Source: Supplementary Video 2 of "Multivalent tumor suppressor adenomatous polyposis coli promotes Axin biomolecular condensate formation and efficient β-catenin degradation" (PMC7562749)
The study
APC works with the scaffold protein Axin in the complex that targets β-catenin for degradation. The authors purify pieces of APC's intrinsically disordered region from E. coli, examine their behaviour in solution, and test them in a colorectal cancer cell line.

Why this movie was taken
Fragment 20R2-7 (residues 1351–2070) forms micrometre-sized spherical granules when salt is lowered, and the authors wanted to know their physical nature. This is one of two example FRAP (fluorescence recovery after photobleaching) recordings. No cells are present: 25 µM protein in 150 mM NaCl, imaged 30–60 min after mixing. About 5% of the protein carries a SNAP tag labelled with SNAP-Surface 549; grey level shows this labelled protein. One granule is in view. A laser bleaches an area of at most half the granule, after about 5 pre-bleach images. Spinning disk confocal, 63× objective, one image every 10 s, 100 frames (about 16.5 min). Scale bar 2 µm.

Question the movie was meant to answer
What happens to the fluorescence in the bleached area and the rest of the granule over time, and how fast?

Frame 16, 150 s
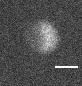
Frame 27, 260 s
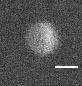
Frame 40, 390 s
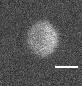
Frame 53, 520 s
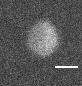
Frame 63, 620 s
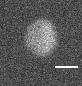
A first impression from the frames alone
Ovality grows for 14 min after the bleach instead of relaxing to a sphere. Frames: the granule is round before the bleach and then lengthens along the border to about 3.1 µm by 390 s and 3.2 µm by 990 s, while staying near 2.7 µm across. The bleached edge is well labelled by then, so a hidden edge is not the cause. Established: surface tension should drive a simple liquid droplet back to a round shape. The authors' fusion videos reportedly show pairs rounding up. Inference: this bleached granule may carry a lasting mechanical asymmetry, such as a stiffened half, a crosslinked interface, uneven swelling or new adhesion to the glass. The material probed by FRAP might then differ from the unperturbed granule.

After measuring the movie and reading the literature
Half-bleached APC droplet turns oval and stays oval
In one of two recordings, a round droplet of the tumour suppressor APC became about 20% longer along the laser-bleach border than across it over some eight minutes and did not round up again before the recording ended; the other bleached droplet ended almost round, so the cause is unproven.

In one of two half-bleached granules the shape changed for good within the recording; in the other it did not. That count, and the lack of any test of cause, limit everything below.

The main granule was round for 15 frames. After the bleach its length along the border, relative to its width, rose from 1.01 to 1.03, 1.10 after about two minutes and 1.19 after about eight, then held to the end. This fit allows for the dark half. I tested it on synthetic round spheres, freshly bleached to nearly recovered, in and out of focus: it reads 0.98-1.00 in all. A plain ellipse fit gives 1.23 at the end but exaggerates the first frames. Edges measured without a model agree, and the bright side alone flattens late. The first reader's observation stands, except that growth levels off.

It is unexpected for a free liquid. In both fusion movies, unbleached merged droplets of similar size lose elongation with time constants of about 3 s and 38-53 s, ending near 1.1. The bleached granule gains elongation over minutes, while labelled protein still enters its bleached half.

Evidence against a simple laser effect: Video 1's granule, bleached the same way, ends at 1.02. Its neighbour's ratio scatters between 0.89 and 1.04, so smaller deviations there carry no weight. Both granules look smaller just after the bleach, but a focus shift could do much of that, so I do not claim contraction. In the main movie the side that flattens late is the unbleached one, which a stiffened bleached half does not predict. Granule and neighbour in Video 1 drift together, so granules probably rest on the glass, and uneven wetting could hold an oval. I rate altered material and wetting about equal; they may act together.

Seen: onset after the bleach, axis along the border, no relaxation. Untested: cause and mechanism. Nothing is claimed beyond this granule.

The paper gives recovery of intensity only; shape after bleaching is not in the passages read, Fig. 1, Fig. 2 or the supplement text. The nearest paper opened shows FRAP light gelling spidroin condensates with loss of exchange; UV can also arrest rounding of DNA condensates. What is left as new is a single APC droplet that keeps mixing yet turns oval along its bleach border. Rotated borders, laser dose series, z-stacks and passivated glass would decide it.

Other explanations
1. Asymmetric wetting or pinning on the glass, without a change of the material: about 40%, not separable by these data. For: in Video 1 the granule and neighbour drift together (r = 0.87 and 0.85) in steps of 0.3-0.5 px, so they probably rest on or stick to the glass; Methods say granules settle. Against: stable and round until the bleach, axis along the border.
2. Hidden edge or uneven label: about 5% for the late shape. Checks speak against it; it does explain much of the early plain-fit jump.
3. Stage, optics or focus: about 10%. Focus alone leaves H/W at 0.98-1.00. The main movie has no neighbour, so an optical cause there is not excluded; in Video 1 the neighbour's own ratio swings between 0.89 and 1.04, so ratios of 1.02-1.05 mean little.
4. Unseen fusion or an optical force: about 5%; no sign in the frames.

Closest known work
Nearest: PMC11258780 (opened). A FRAP laser pulse near-instantly gels mini-spidroin condensates; labelled protein then does not recover there while unbleached neighbours still fuse; tau is unaffected. Same: the measuring light may alter the droplet. Different: other protein, 405 nm light, exchange lost. Left as new: one APC droplet whose label keeps mixing while its outline turns oval along the bleach border and does not relax.
PMC13183982 (opened): UV crosslinks DNA condensates and arrests rounding; different light, material and whole-sample exposure.
PMC9758202 (opened): half-bleach FRAP method; no shape change in the passages read.
PMC11480758 (opened): condensates wetting and rewetting glass; relevant to the wetting rival.
PMC10817841, PMC8403986: seen in search only, not opened.

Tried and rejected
Hidden edge as whole cause: rejected. Full-size ovality at once: rejected as fit bias; growth is gradual. Immediate bright-side flattening: not seen until about frame 46. Contraction at the bleach in both movies: not kept as a claim; in Video 1 the bright edge moves in by only about 1.2 px relative to the neighbour and returns (10.8 to 12.0 to 10.8), and focus shifts give changes of similar size. Faint lengthening in Video 1 as a repeat: not kept; H grows 32.5 to 35.0 px while the neighbour's does not (20.8 to 20.4), but W recovers too and the ratio ends at 1.02. Literature searches for bleach-induced shape change found no matching report.

